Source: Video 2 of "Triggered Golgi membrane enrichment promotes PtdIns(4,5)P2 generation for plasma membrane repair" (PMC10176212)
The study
The authors puncture hyp7, the large multinucleate (syncytial) epidermal cell of living young adult C. elegans, with a microinjection needle, and image fluorescent markers of membrane lipids and organelles to study how a large plasma membrane wound is repaired.

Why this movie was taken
It is part of the basic description of needle wounds, in animals without drug or RNAi treatment. The worms carry Pcol-19-PH::GFP (zjuSi175): the PH domain of PLC-δ1 fused to GFP (green), which binds the membrane lipid PtdIns(4,5)P2, expressed in the adult epidermis. There is one panel and one channel, a single confocal plane, from worms immobilised with levamisole on agarose. The printed clock (h:min:s) runs from 00:05:00 to 01:34:40, apparently time after wounding. The caption gives 90 min at 30 s intervals, but the clock and frame count suggest about 20 s. Scale bar 10 µm. No label marks the wound.

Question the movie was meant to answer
Does the PtdIns(4,5)P2 marker change in brightness or distribution after a needle wound, and if so where, when and in what form?

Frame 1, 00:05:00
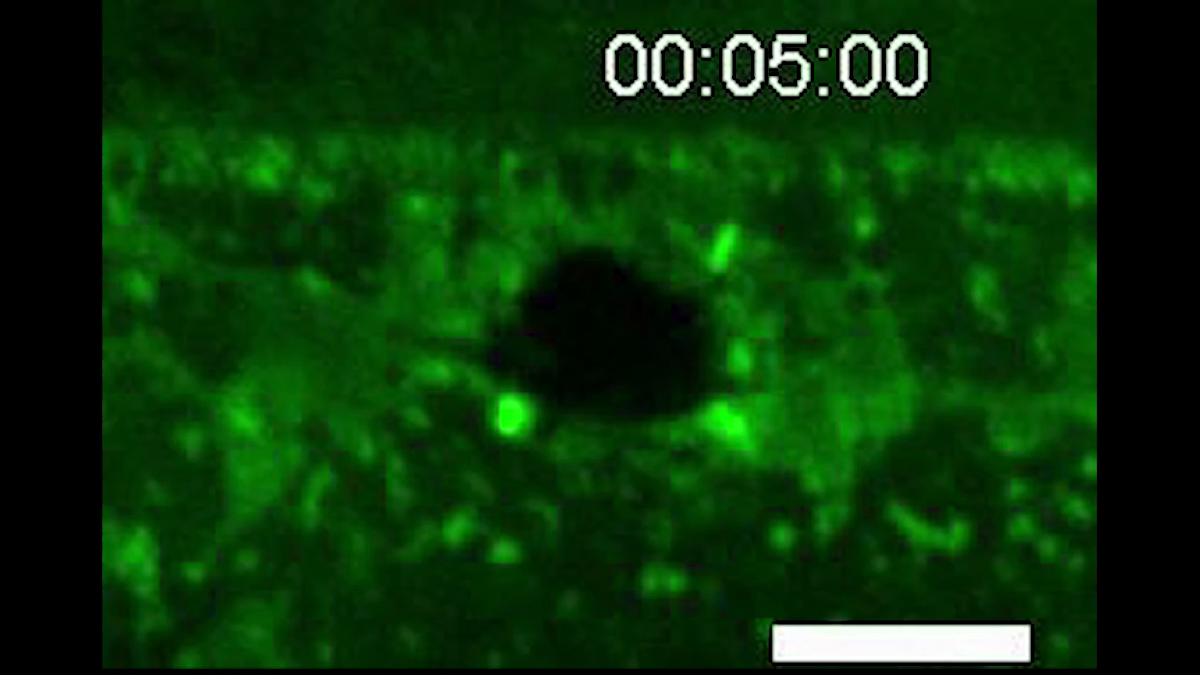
Hyp7 is a thin epidermal syncytium that wraps most of the worm, its apical membrane lying beneath the collagen cuticle. Because its many nuclei share one cytoplasm, a puncture threatens the whole tissue, and no neighbouring cell can crawl in to cover the gap, so hyp7 must rebuild its own membrane and cortex. PtdIns(4,5)P2, a minor lipid of the inner leaflet, normally ties the plasma membrane to actin regulators, exocytosis and endocytosis. The PH::GFP probe binds it reversibly, so a local rise can mean more lipid, but also folded or stacked membrane or delivered vesicles. The experiment asks whether this lipid marker reorganises around the wound.

Five minutes in, hyp7 appears still open in this plane: a gap roughly 8 by 6 µm lacks even the diffuse probe signal seen in the surrounding epidermis. It probably contains the puncture, although nothing labels it, and intact membrane that has lost its PtdIns(4,5)P2 could widen it. After laser wounding, this kind of probe briefly vanishes from an area larger than the wound (PMC7043892). The wound margin carries no continuous PtdIns(4,5)P2 ring. Instead, a few intense patches sit at or near its edge, perhaps early membrane accumulation or damaged, crumpled membrane. Elsewhere, hyp7 carries scattered puncta and short tubules. Unwounded hyp7 has similar stationary puncta, probably endocytic structures or membrane folds, so the patches alone do not yet prove recruitment.

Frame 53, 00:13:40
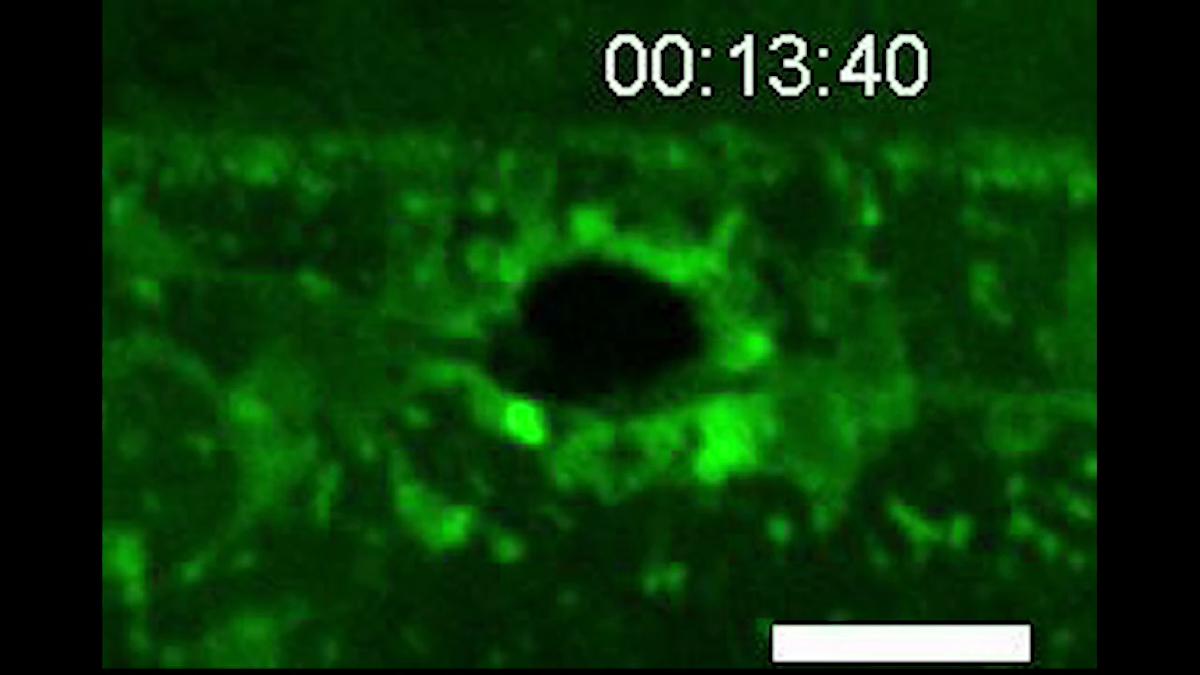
Hyp7 is now concentrating PtdIns(4,5)P2-bearing membrane around the puncture, which supports local recruitment, since puncta farther away brighten little. The build-up is gradual and uneven. The early patches enlarge first, although the short rod among them lengthens until about 10 minutes and then merges into the margin. A mottled band fills in along the side farther from the visible body edge; it rises slowly from the start and is clear by about 9 to 11 minutes. The opposite margin follows at about 12 to 13 minutes. Together they form a broken collar, up to 2 to 3 µm wide, still weakest at one end of the wound.

The collar's lumpy texture and minutes-long growth suggest vesicles or folded membrane gathering at the edge, perhaps with local lipid synthesis. The probe cannot separate these.

The gap has become smoother and has lost about a quarter of its area, to about 7.5 to 8 by 5.5 µm, most of it on the side where the mottled band forms. Membrane accumulation and narrowing therefore proceed together. The narrowing may be closure, but PtdIns(4,5)P2 returning to intact membrane at the rim would look the same. The smoother edge may reflect cortical tension, but actin is not labelled here.

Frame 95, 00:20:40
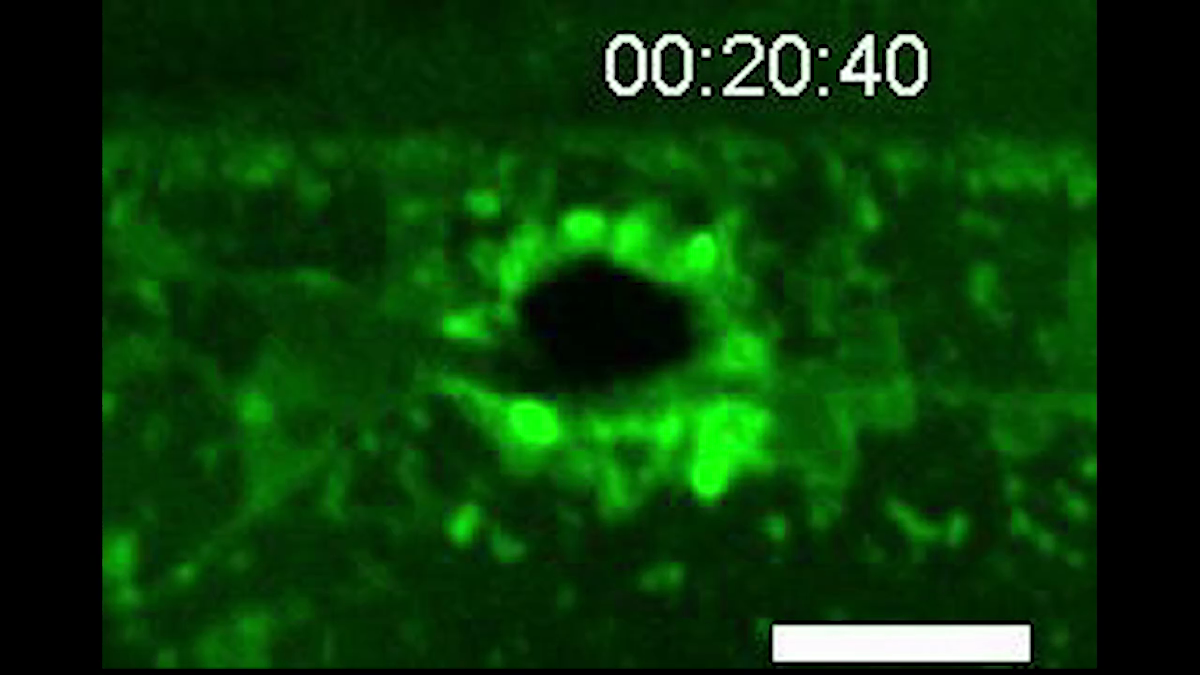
Hyp7 is now packing PtdIns(4,5)P2-bearing membrane into compact bodies around the wound rather than spreading it into a smooth ring. On the margin nearer the body edge, the mottled band resolves from about 17 minutes into three bright, rounded foci, each roughly 1 to 1.5 µm across. The opposite margin condenses into a beaded strip joining the two large early patches, one of which extends away from the hole. The weak end gains its own focus by about 20 minutes.

The foci mostly brighten where they already sit, which favours local folding, clustering or fusion of membrane over long-range transport of large pieces. Signal farther away holds steady or dims slightly, so the gain is local; one small patch near the wound also compacts.

The gap loses a further sixth or so of its area, to about 7 by 5 µm. Faint signal enters both the weak end and the side farther from the body edge, while the margin with the three foci hardly moves. Hyp7 is therefore narrowing the gap mostly from one side while it reinforces the whole margin.

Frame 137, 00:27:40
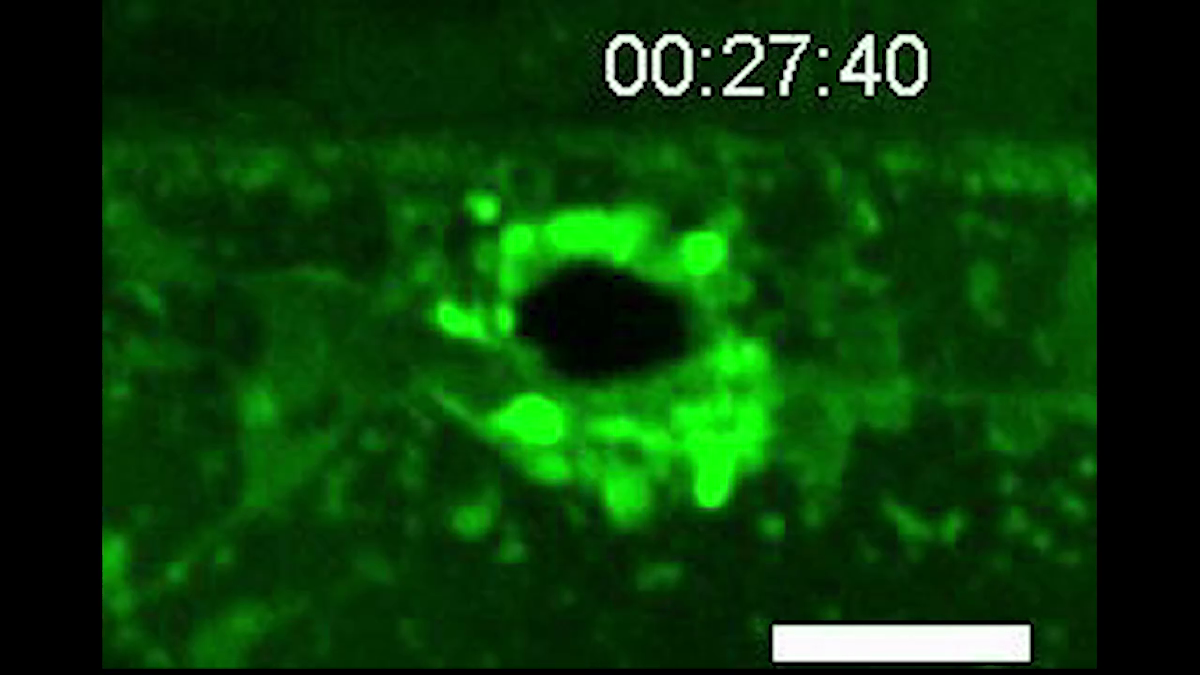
Hyp7 keeps loading PtdIns(4,5)P2-bearing membrane onto the wound margin, and the separate foci are now joining. On the side nearer the body edge, two neighbouring foci merge by about 23 minutes into a bar roughly 4 µm long that then brightens, while the third stays apart. This favours local clustering or fusion, though in one plane touching bodies look the same as fused ones. A small focus also settles at the weak end.

The opposite margin thickens away from the hole: the large patch there spreads into a lumpy mass, and another body brightens 3 to 4 µm from the edge. Distant puncta do not brighten, so the gain remains local.

The gap loses about another fifth of its area, to about 6.5 by 4.5 µm, mostly before 25 minutes as faint signal fills the weak end and the side farther from the body edge; narrowing then slows. Along much of the margin, a dim zone separates the brightest bodies from the hole, probably cytoplasm or thin membrane carrying little probe. The bodies therefore seem to reinforce or store membrane behind the edge, rather than plug the hole directly.

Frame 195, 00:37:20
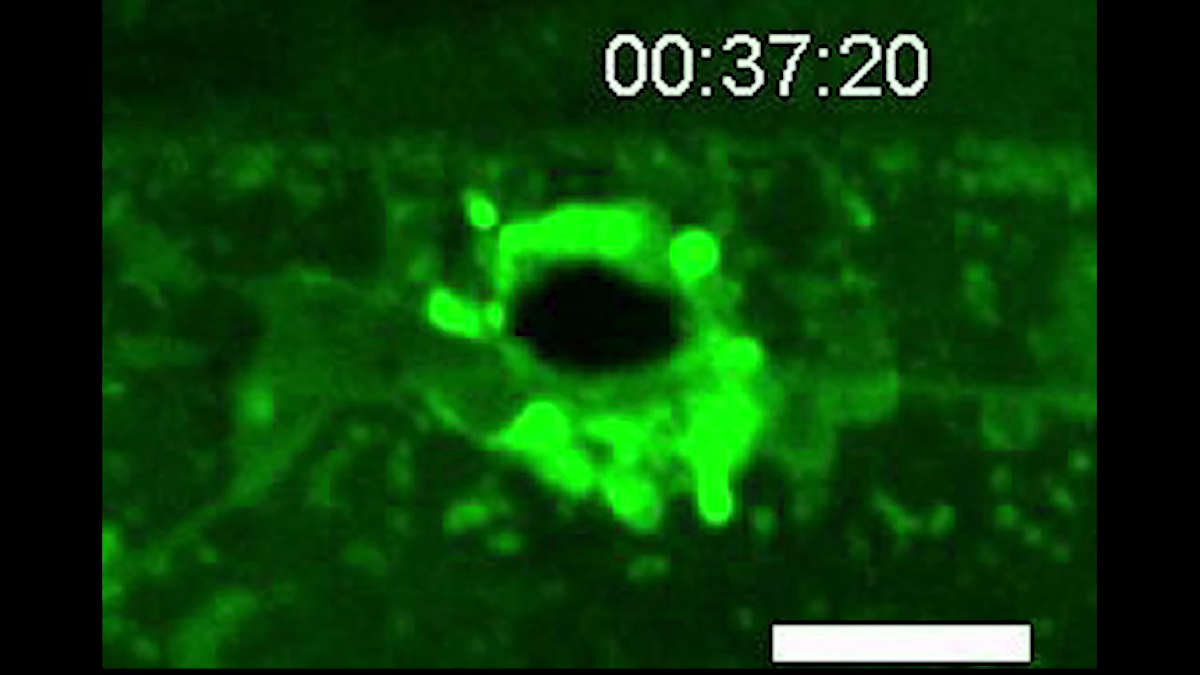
Hyp7 is now consolidating the PtdIns(4,5)P2-bearing membrane it has gathered, mostly by joining and filling in existing bodies. On the side nearer the body edge, the small focus at the weak end stays distinct until about 36 minutes, then joins the bar, making it roughly 6 µm long. The third focus remains separate. Across the wound, the lumpy mass fills its dim internal clefts and becomes nearly solid, while the neighbouring large patch links with bodies behind it into a chain. This fits local packing or fusion of membrane, though saturated signal can make close bodies look joined and hides further gains in brightness.

Distant puncta still show no matching rise. The gap narrows only to about 6.5 by 4 µm, mainly as the dim zone advances from the side farther from the body edge while the bright bodies stay behind. Closure therefore probably involves a thin, probe-poor margin, perhaps drawn in by unlabelled actin, with the bodies acting as reinforcement or membrane stores.

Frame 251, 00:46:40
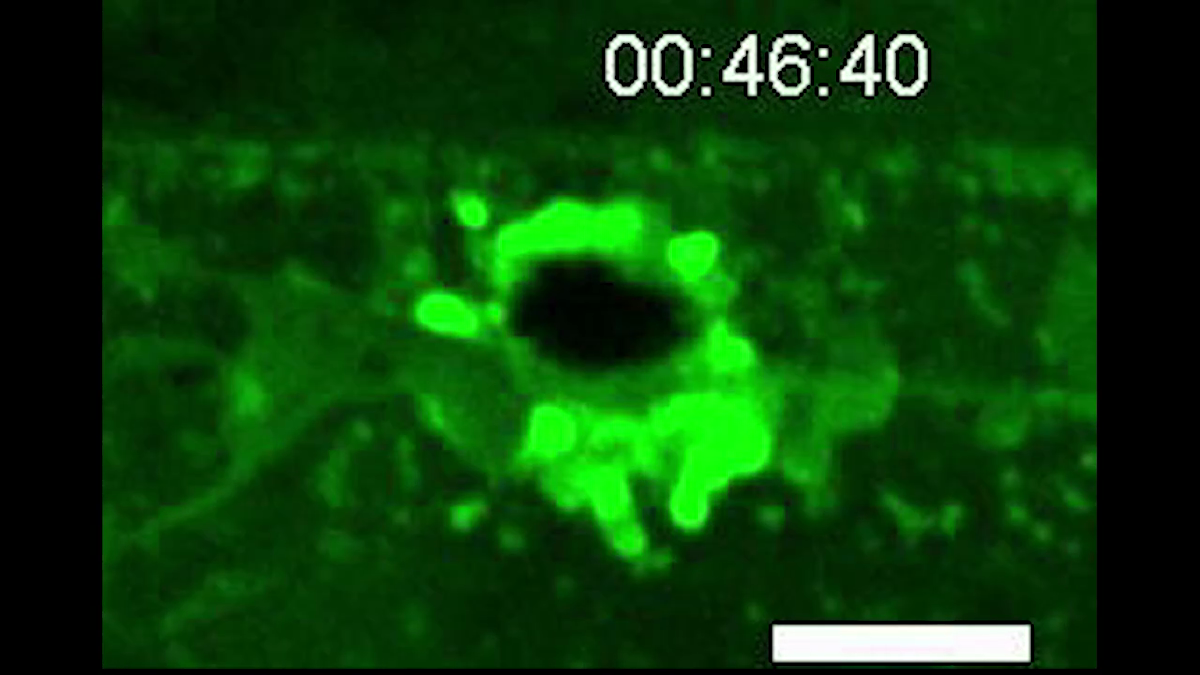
Hyp7 is remodelling the membrane store behind the wound while closure has nearly stalled: the gap stays about 6.3 by 4 µm with the same area, and the dim zone no longer advances measurably. Further rearrangement of PtdIns(4,5)P2-rich bodies therefore does not by itself shrink the hole.

The clearest change is on the side farther from the body edge. The outermost body of the chain becomes an oval with a dimmer centre at about 40 to 42 minutes, then lengthens by about 43 minutes into a rod pointing away from the wound. The dim centre hints at a membrane-bound tubule or folded sheet rather than a solid lipid deposit, but one plane cannot show a lumen.

The neighbouring lumpy mass broadens toward the middle, and the third focus and its neighbours change outline, mostly after about 45:15. Structures across the whole epidermis change at that same moment, so the imaged plane has shifted and these late changes need not be remodelling.

The large patch beside the mass stands out again as a rounded body, and the bar still looks lobed, so their earlier joining probably reflected close packing more than complete fusion. Distant puncta show no sustained rise.

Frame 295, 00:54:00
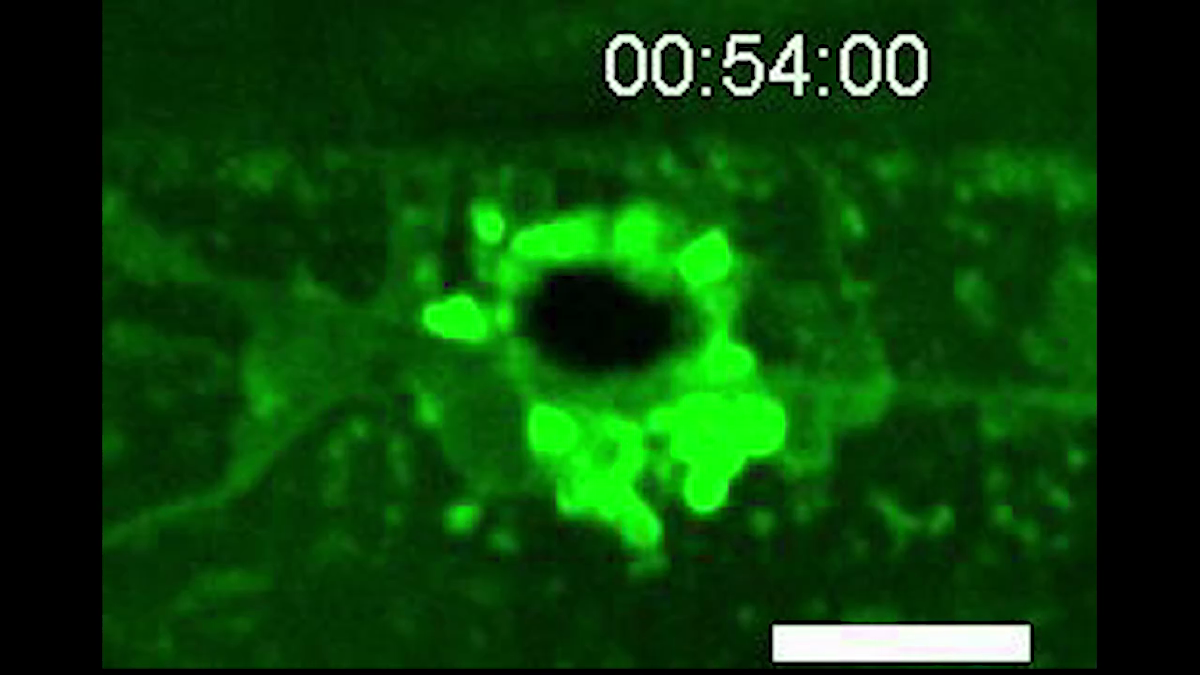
Hyp7 is still rearranging its PtdIns(4,5)P2-rich membrane store, and the gap shrinks slightly to about 6 by 4 µm. Most of that loss is along its long axis, with some dim, probe-poor material advancing between the bar and the third focus. Closure has therefore slowed rather than stopped.

At the end opposite the formerly weak one, faint signal strengthens into a strand linking the third focus to the body across the wound, making the collar more continuous there. The bar does the reverse: a shallow notch seen by about 49 minutes becomes a clear division by 54 minutes, consistent with parts that were closely packed rather than fully fused.

Behind the opposite margin, the rod lengthens slightly until about 51 minutes, then draws back and thickens, while a small ring with a dim centre appears within the chain. This could be folded membrane or a vesicle-like compartment. However, the imaged plane shifts abruptly near 51 minutes and again near 54, changing structures across the whole epidermis, and the bar's division deepens over the same minutes. Part of this sharpening may therefore be a new optical section through the same bodies. Distant puncta show no matching gain.

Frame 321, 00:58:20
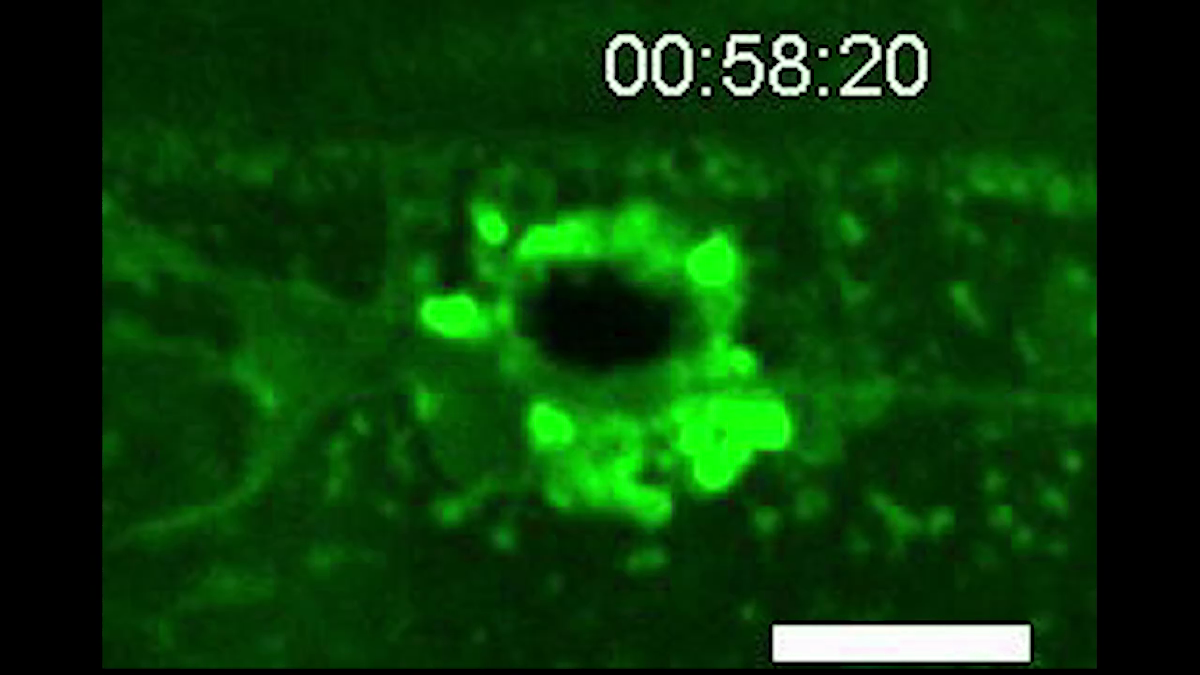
Hyp7 leaves the gap at about 6 by 4 µm, and its PtdIns(4,5)P2-rich store looks thinner, but this is more likely a shift of the imaged plane than a loss of membrane. Both halves of the divided bar dim, the body on the strand across from the third focus shrinks from nearly 2 µm to just over 1 µm, and the lumpy mass draws in slightly at its outer edge. The body-edge strip and distant epidermis also dim, by up to about a tenth, distant structures lose contrast, and the rim of the hole becomes more blurred. Bodies lying partly outside the new plane would then fade most, as the bar and the chain do here.

Within the chain, the rod tip appears to retract more than 1 µm and swing to lie more parallel to the margin, and the small ring loses its outline. These changes are sharpest at about 57 minutes, when the whole field steps again, so neither can be read as a real retraction or a short-lived compartment.

Some local membrane retrieval or PtdIns(4,5)P2 turnover remains possible, since distant signal falls less than wound signal, but the movie cannot show it. The gap does not visibly reopen.

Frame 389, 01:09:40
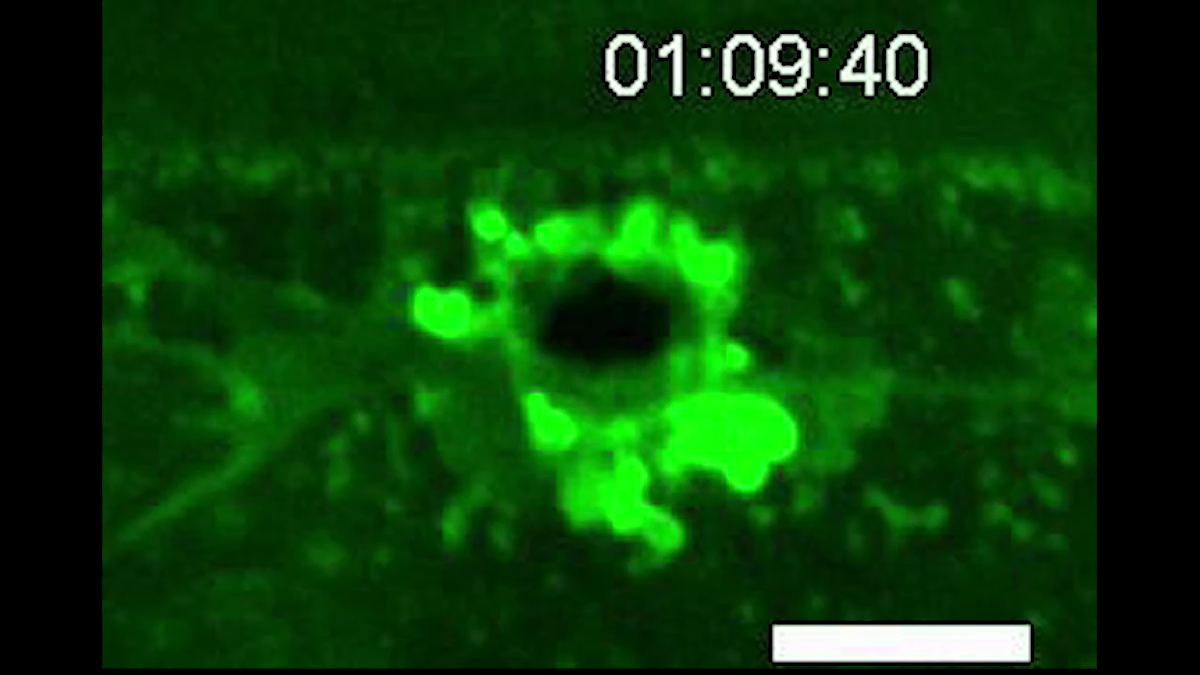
Hyp7 has resumed slow closure behind a probe-poor margin. The gap shrinks from about 6 by 4 to 5.3 by 3.5 µm, losing nearly a fifth of its area, almost all of it by about 65 minutes. The dim margin widens inward most clearly at the formerly weak end, while the bright bodies largely stay behind it. The loss is smooth between two small shifts of the imaged plane, so refocusing alone is unlikely to cause it. This again favours closure by a margin carrying little PtdIns(4,5)P2, perhaps pulled by unlabelled actin.

The side nearer the body edge stays a thin, uneven band until about 66 minutes, then resolves by 68 minutes into separate compact beads, and the third focus gains a lobe. Membrane may be rounding up or fragmenting, but distant structures also change near 65 and 67 minutes, so part of this is probably a new section through bodies already present. Across the wound, the lumpy mass fills its clefts and broadens from about 5 to 5.5 µm, its small dim pore becoming hard to see; saturation may exaggerate this. The chain's mottled part condenses and its tip lies about 1 µm farther out again.

The store as a whole is therefore still present. Distant puncta still do not brighten.

